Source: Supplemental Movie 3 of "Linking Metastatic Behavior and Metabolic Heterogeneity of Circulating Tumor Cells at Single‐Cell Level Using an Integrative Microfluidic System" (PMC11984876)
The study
The authors grow spheroids of HCT116 human colon cancer cells on a chip, take cells off them as a model of circulating tumour cells (CTCs), let these settle for 30 min on a layer of human endothelial cells (HUVEC), and record how single cells or clusters behave under flow before measuring their metabolites.

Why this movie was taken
It is an example of a CTC cluster in the flow test. A semi-open microfluidic chip is lowered over chosen cells on the HUVEC layer to form a closed space, and ultrapure water is pumped through at 20 µL/min (simulated shear stress about 25-30 dyne/cm²). Single bright-field view; no fluorescent marker is shown. The label "Speed:3X" is printed; there is no clock or scale bar. HCT116 cells are about 12 µm across on average. The flow direction, the cluster's layer of origin in the spheroid and any drug treatment are not stated.

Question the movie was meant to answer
How do the position, shape and cell-cell contacts of a tumour cell cluster on an endothelial layer behave under flow?

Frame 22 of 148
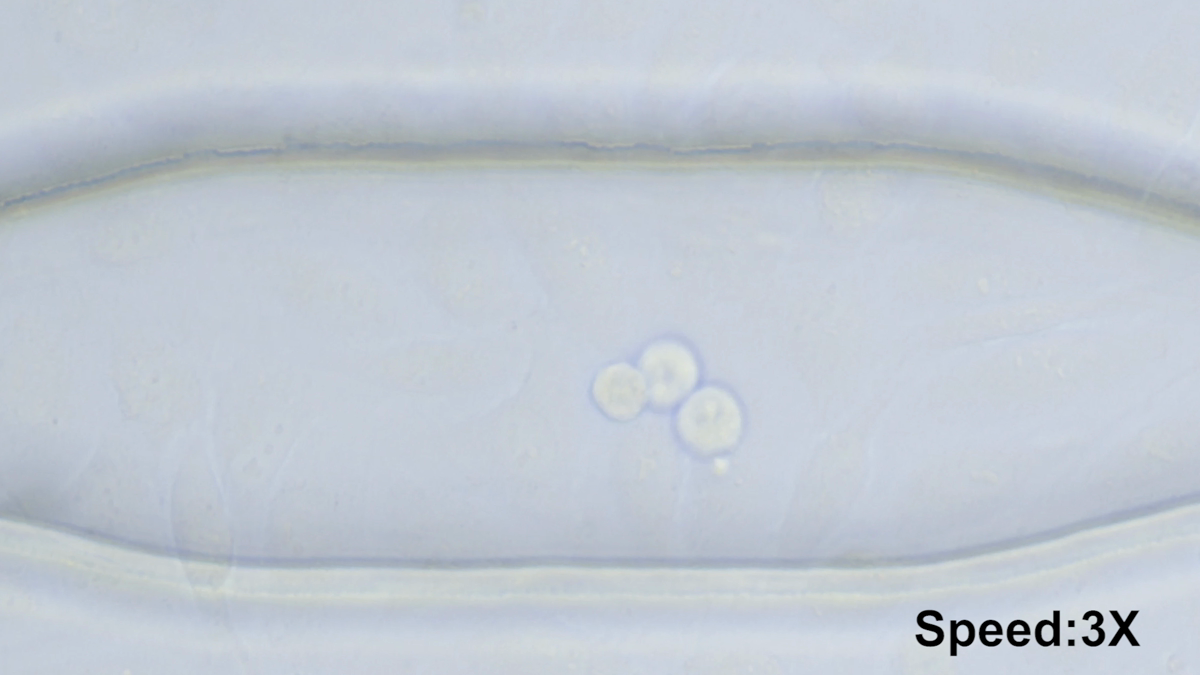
Three HCT116 cells sit as a short chain on a living endothelial floor, held by two kinds of bond that flow will test: tumour cell to tumour cell, and tumour cell to HUVEC. In other work, HCT116 cells express both E- and P-cadherin, and their spheroids still form after E-cadherin knockdown but not in sublines that have lost P-cadherin (PMC5773514), so either cadherin may join these cells. Attachment to endothelium usually begins with weak receptor-ligand bonds and strengthens as integrins engage and the cell spreads. Neither set of molecules is labelled here. In a vessel, this balance helps decide whether a cluster arrests, rolls, breaks up or is swept on.

After their 30 min of settling, the tumour cells remain round, bright and smooth-edged, with no visible protrusions, so they have probably attached without spreading and stand up into the flow path. The HUVECs, by contrast, are so flat that only faint outlines show between the chip walls. The middle cell overlaps one neighbour broadly but meets the other at a narrower contact, perhaps the weaker link. A small round body beside that outer cell could be a bleb or debris.

A single frame cannot show whether flow has begun. Because the perfusate is ultrapure water, the cells will face osmotic swelling as well as shear, so later shape changes or detachment need not be purely mechanical.

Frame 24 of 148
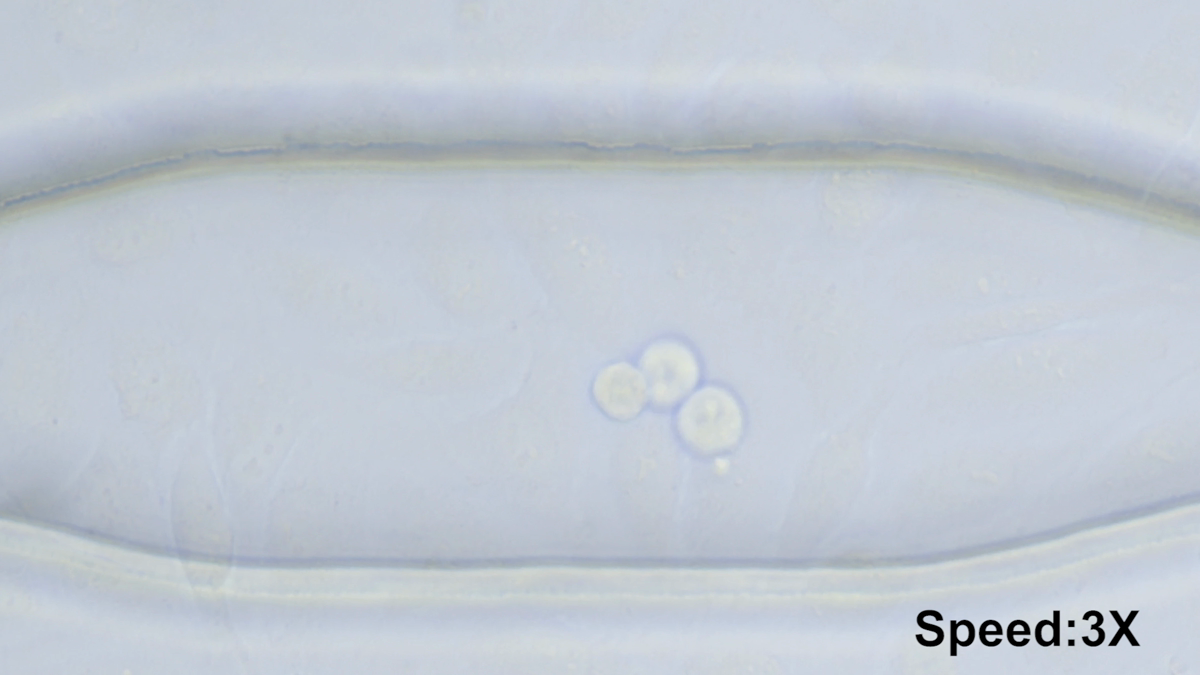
The tumour cell cluster is holding: over these two frames all three HCT116 cells keep their places on the endothelium, their round outlines and both contacts, including the narrower one I suspected was weaker. Even the small round body stays beside its outer cell, so it is probably tethered there or stuck to the floor, which does not settle whether it is a bleb or debris.

Nor has any cell visibly swollen or blebbed, and the HUVEC outlines beneath look the same. Cells in pure water would be expected to take in water and swell within seconds to minutes, so either the water has not yet reached them in force or the interval is too short to show it. The stillness therefore fits bonds that resist the flow, but equally a chamber in which flow has not begun, and it cannot yet be read as strong adhesion.

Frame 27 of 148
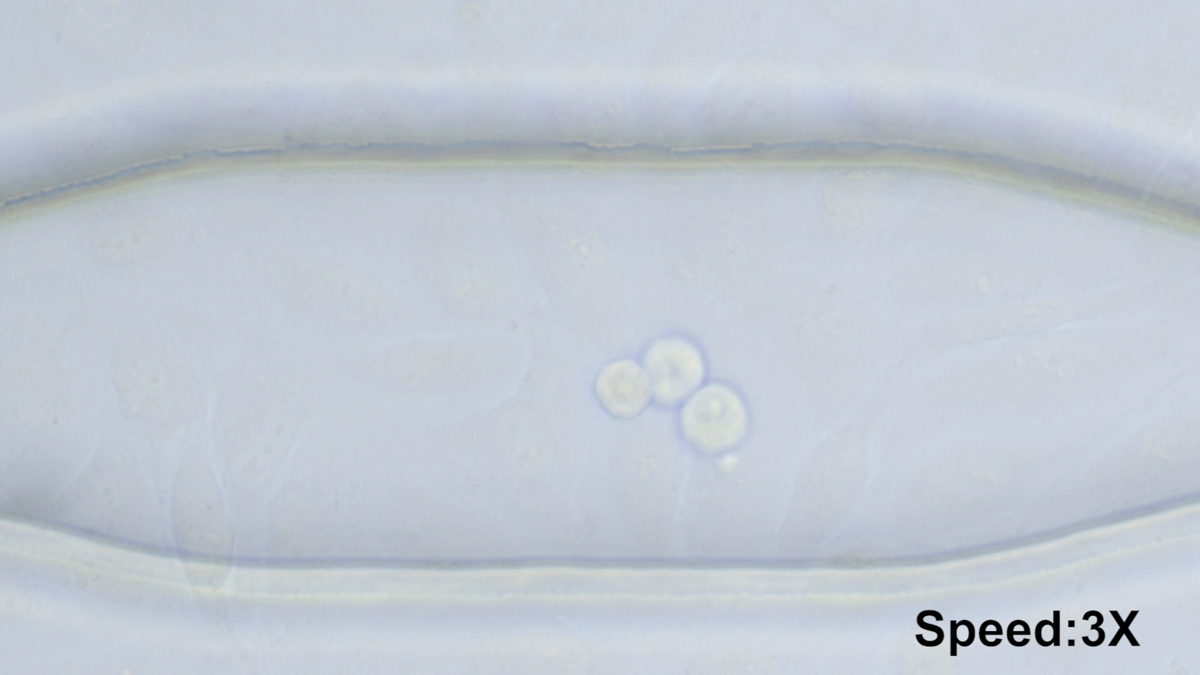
The cluster has begun to give slightly: all three HCT116 cells shift together by a small fraction of a cell diameter, probably about 1 µm, while the endothelial marks beneath them and the chip walls stay put. This fits a weak force taking up slack in the attachments without breaking them. Round, unspread cells could lean or roll a little on their tethers in this way. It hints at fluid starting to push, but it is a single step between two pictures, so it shows neither whether the movement has stopped nor a firm flow direction.

Both tumour cell contacts persist, so the cells move as a linked unit. The small round body travels with them, about twice as far as its neighbour, so it is more likely loosely tethered to that cell than stuck to the floor. No swelling is evident, so a mechanical nudge explains this better than osmotic change.

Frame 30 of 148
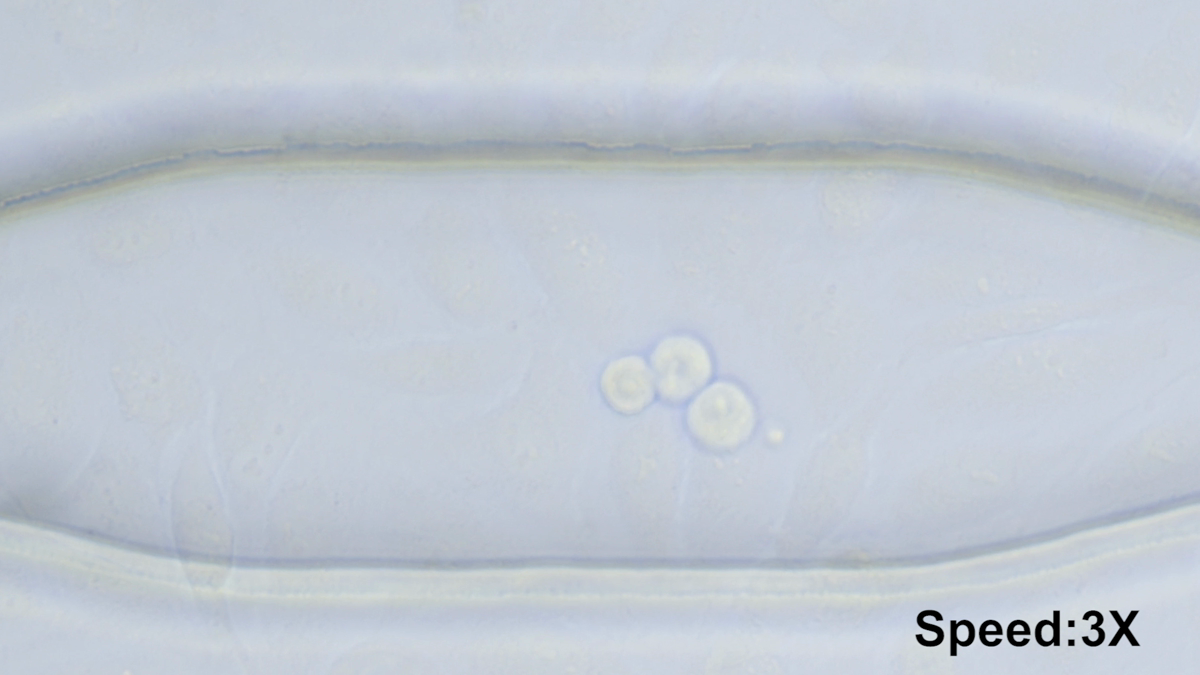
Flow is now probably pulling on the cluster, and the clearest sign is the small round body. It swings quickly, by about 50 degrees, around the outer HCT116 cell from one flank toward the far end of the chain, then moves farther out until a clear gap separates them. The faint marks inside that cell barely turn, so the body moves around the cell rather than being carried by its rolling. A free particle in strong flow should be swept away, so this one is probably still held, perhaps by a membrane strand too thin to see or by the floor. The gap argues against a simple surface bleb, and the swing suggests flow runs along the chamber toward the side where the body now lies.

The three tumour cells first move the same way by roughly 2-3 µm, then recoil by a little under half while the HUVEC floor stays still. That fits elastic attachments stretched by a surge that then eases, or a brief loading against which they spring back; a pump pulse could do either. Both tumour cell contacts hold, though the smaller end cell moves slightly less than the others and may be the better anchored. None visibly swells.

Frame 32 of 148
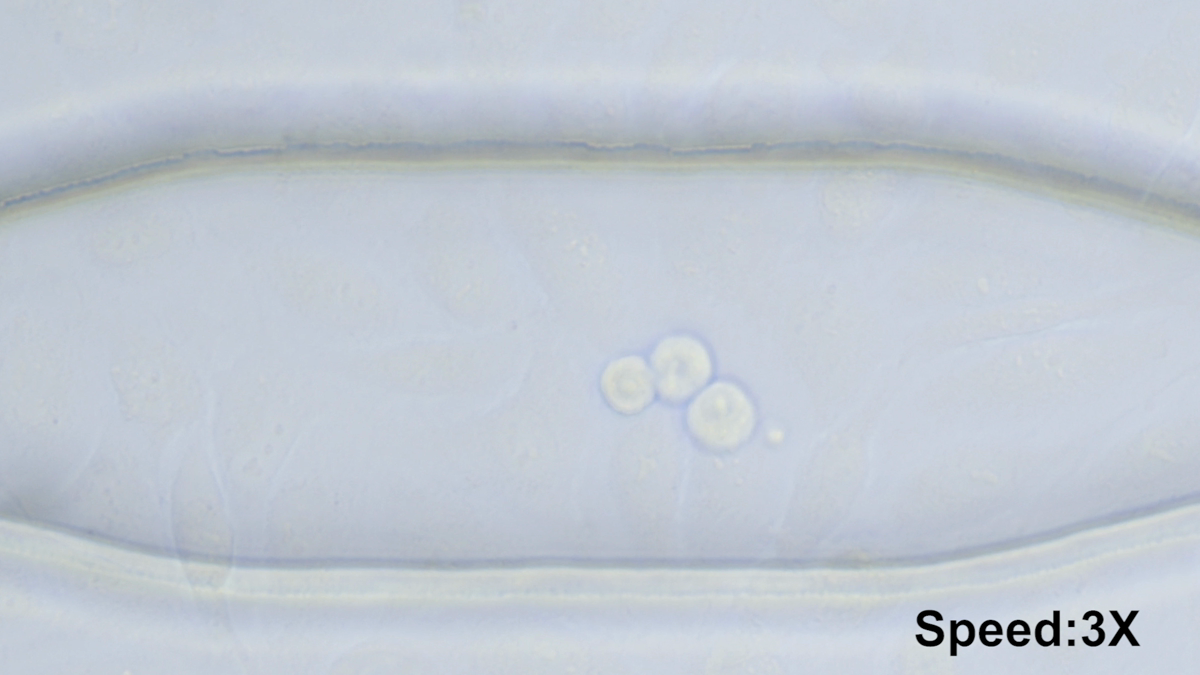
The cluster shows no further movement: all three HCT116 cells, both of their contacts and the small round body lie exactly where they were after the partial recoil. The movie repeats the same picture across this short interval, so this stillness cannot show that pull and attachments have come into balance.

The earlier reading therefore stands as it was. The small body is held off from the outer cell by a gap, probably restrained by an unseen strand or by the floor, and the three cells rest about 1 µm or slightly more from where they began, with their tethers possibly still under load. Nothing here adds evidence on flow, swelling or the state of the HUVECs.

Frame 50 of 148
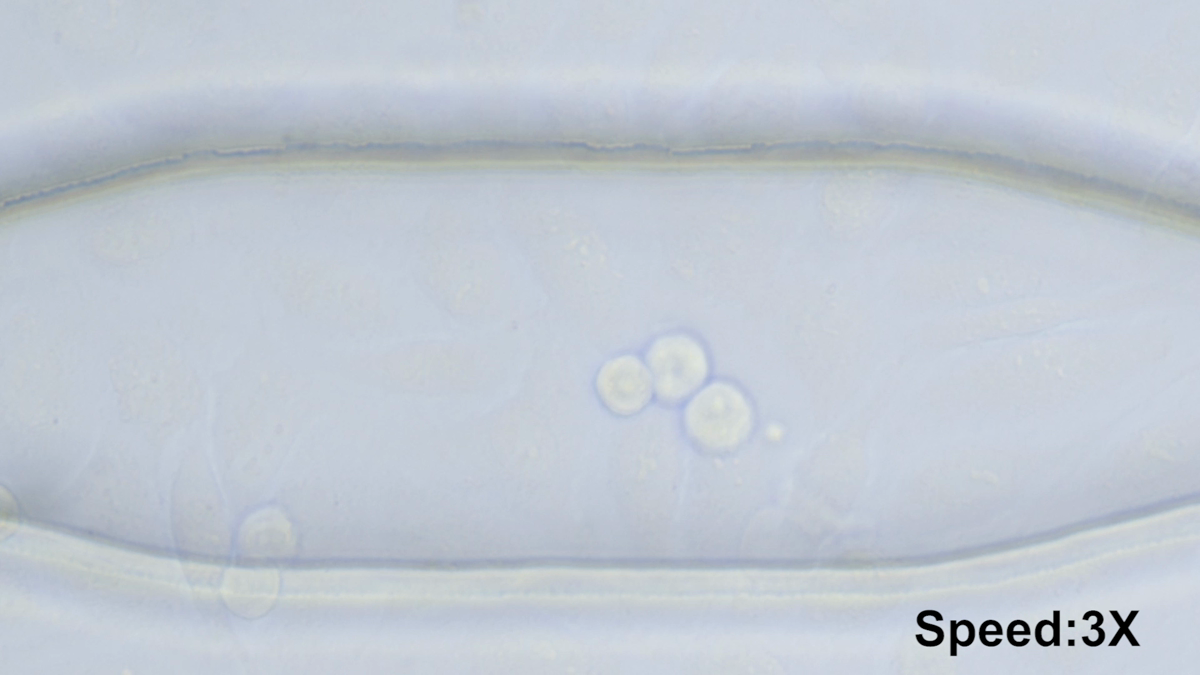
The cluster first recoils and then holds, while other changes appear around it. Early in the interval the three HCT116 cells spring back together by somewhat under 1 µm, and the small body goes with them, so it is probably tethered to the outer cell. After that step the cells drift only slightly. This continues the earlier recoil, as expected if a surge of flow has eased and stretched attachments relax. Both junctions stay intact, with no obvious swelling, and the body keeps its gap.

In the same step part of a round body appears at the side wall, and a little later a touching pair of round bodies, close in size to the HCT116 cells, appears farther along that wall. Each appears between one picture and the next, so no transit is seen. They are probably cells brought by the fluid and caught in slow flow near the wall, but detached, rounded HUVECs or large blebs are possible. The pair then creeps and pivots a few micrometres away from the cluster, suggesting weak contact.

On the HUVEC floor beyond the cluster, faint wrinkled outlines at the wall grow in place over several pictures. That favours an endothelial edge lifting or ballooning, under shear or osmotic stress, over debris that has lodged there.

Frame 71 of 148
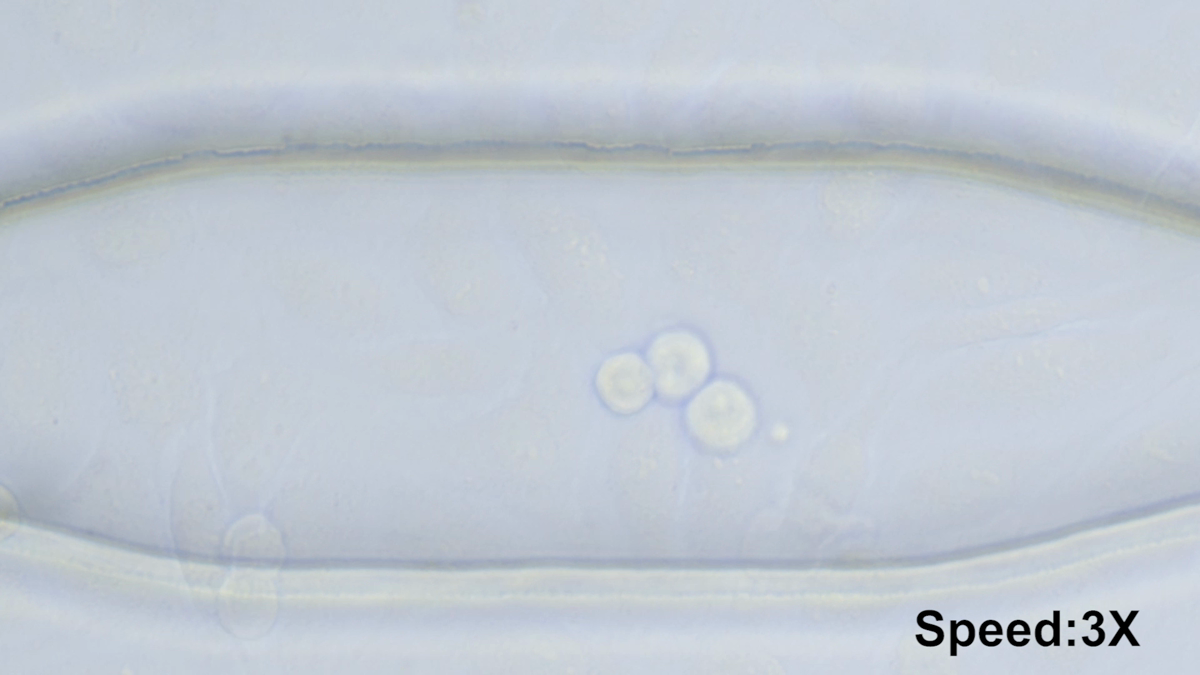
The cluster keeps its hold while its cells begin to swell. All three HCT116 cells stay round, bright and joined at both contacts, with shifts under about 1 µm, but each widens by about 2-3%, bringing the gain since the start to roughly 5-7%. The centres of the middle and outer cells move apart to match. A focus change would not separate centres, so uptake of water is the likelier cause, pushing neighbours apart without breaking their bond. The small body creeps perhaps 1 µm farther out, so its restraint is probably yielding slowly, or the swelling cell is pushing it outward.

At the side wall, the lower body of the pair slides several micrometres beneath the wall edge, and the upper one follows and narrows into a dome against it. Both look paler but keep clear rims, so thinning of their cytoplasm and defocus both remain possible, and rupture is not shown. Because they deform and lie partly across the wall, they may be swollen, lifting HUVECs or large blebs rather than carried tumour cells.

The wrinkled outline beyond the cluster persists and becomes more arched, favouring a lifting endothelial edge. In other work, epithelial cells in distilled water swell, bleb and round up into vesicle-like forms (PMC7750460), so osmotic stress could be acting on tumour cells and endothelium together.

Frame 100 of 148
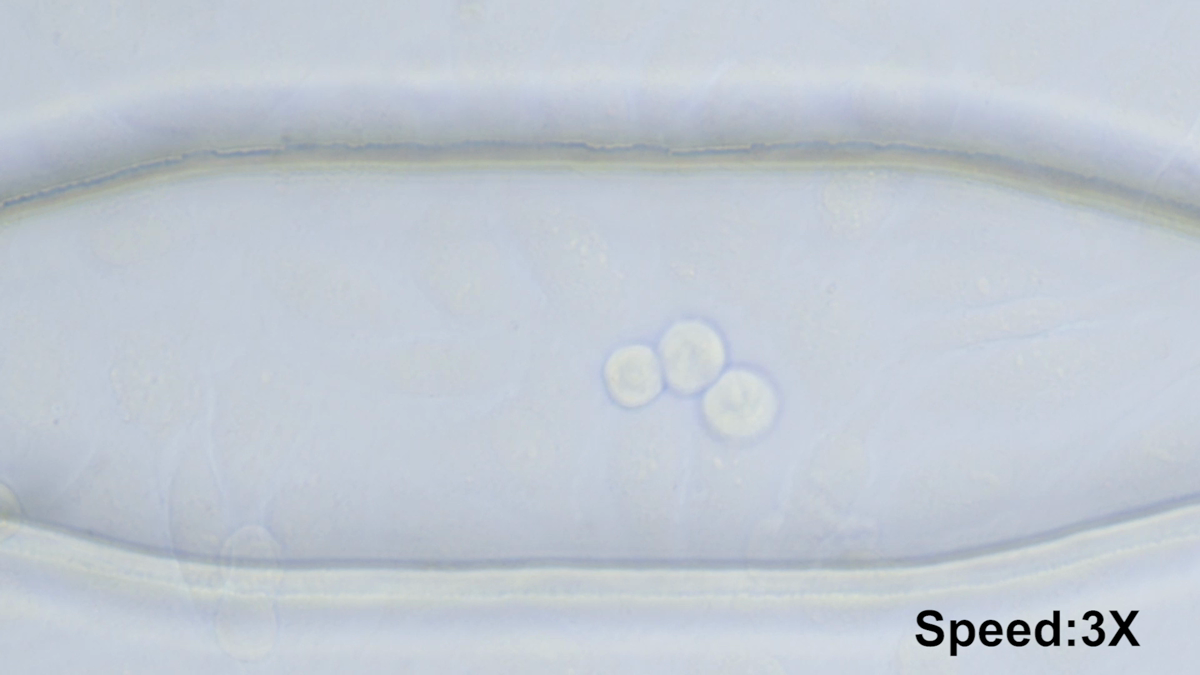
The cluster's grip on the endothelium is now yielding, while its cell-cell bonds hold. For the first half of the interval the three HCT116 cells barely move. Then, in one step, all three jump by about 1-2 µm, and the small body vanishes from beside its cell in the same step. Smaller advances follow, without recoil, to a total of roughly 2 µm for the small end cell and 4 µm for the opposite one. The coincidence suggests that one rise in drag, or the failure of a shared tether, both released the body and broke attachments under the cluster. The movement leads toward the small body's former side, supporting flow in that direction, though it also has a cross-chamber component. The uneven shift stretches the chain slightly, as if drag were pulling on a cluster better anchored at its small end.

Osmotic swelling continues: the tumour cells widen by a further 3-6%, to about 10% over their starting width, and the two larger ones look smoother and paler inside. Swelling also pushes neighbours apart, explaining some of the chain's lengthening and the reduced overlap between the small and middle cells. The HUVEC granules and the lifted edge keep their contrast and place, so the floor shows no sign of general water damage.

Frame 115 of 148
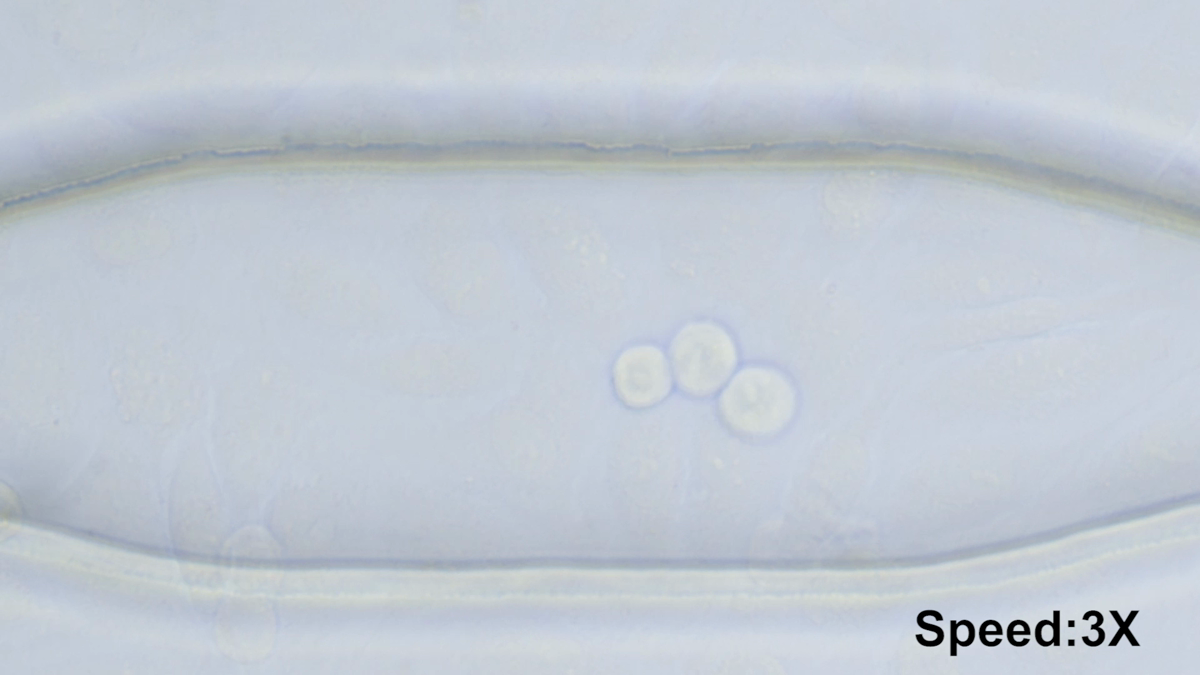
The cluster is slipping along the endothelium faster, with its tumour cell contacts intact. After a slow start, all three HCT116 cells speed up late in the interval and do not recoil: the small and middle cells advance nearly 2 µm and the outer cell about 3 µm along the chamber. This fits adhesions that rupture or peel progressively, as each lost bond leaves more load on the rest, though a rise in flow could do the same.

The first two cells nearly keep their spacing, while the outer cell pivots around its contact with the middle one and swings closer to the chamber axis. That junction thus acts like a hinge, strong enough to hold yet allowing the cluster to align, probably with the flow. The centres still move apart by about 3-4%, slightly more than the cells widen.

Further swelling is slight, about 2% in the two larger cells and less in the small one, so it no longer keeps pace with the movement. The HUVEC granules stay in place, so the slip is of the cluster over the floor.

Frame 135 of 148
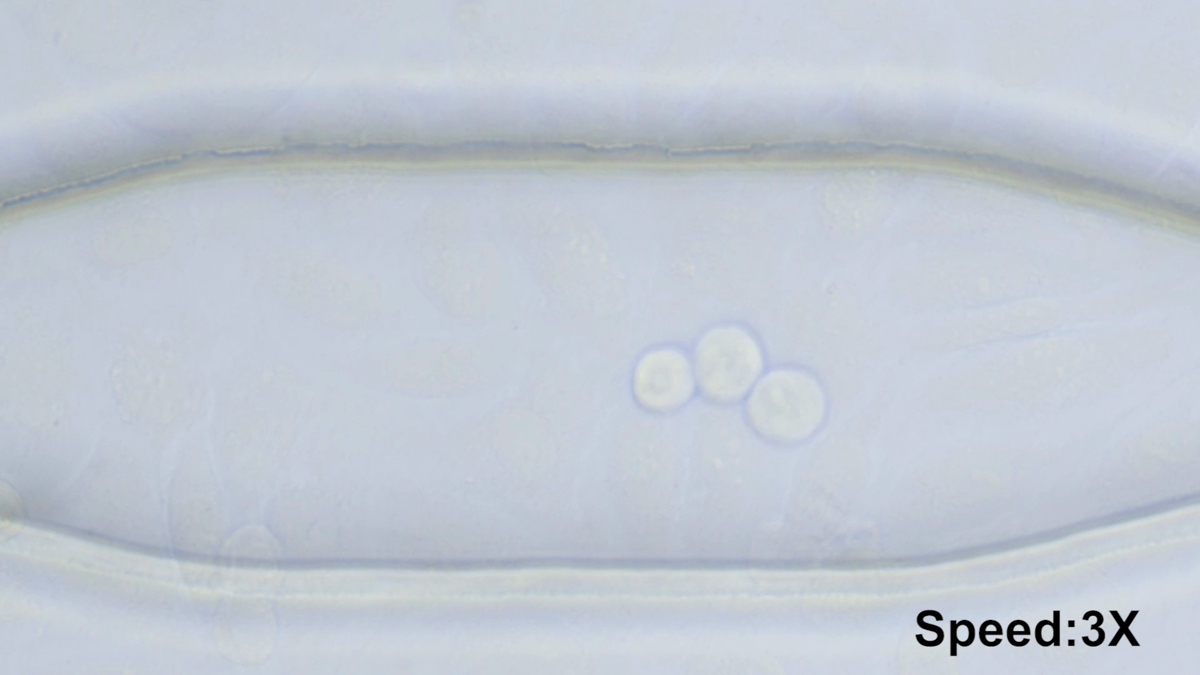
The cluster is now slipping along the endothelium as a joined unit, and in fits rather than smoothly. All three HCT116 cells advance gradually, slow to a crawl partway through, then cover about half the distance late in the interval without recoiling. The small cell gains roughly 4 µm and the outer cell 5-6 µm. Stop-and-go movement fits bonds to HUVEC that hold briefly and then rupture, perhaps re-forming farther on, although pulsed flow could do the same. A free round cell at the stated shear should be swept away far faster, so the cluster is probably still tethered.

Faint marks inside the cells roughly keep their places, favouring dragging over rolling. Both tumour junctions hold, and the outer cell's hinge-like pivot largely stops. The outer cell widens by about 4%, and the other two by 1% or less. The middle and outer centres spread by about as much as swelling would explain, but the small and middle centres part by about 6%, more than swelling accounts for. Their overlap has thus been drawn out almost to a simple touching contact, either by tension along the chain or because the small cell settles lower beside its neighbour. The HUVEC marks stay put.

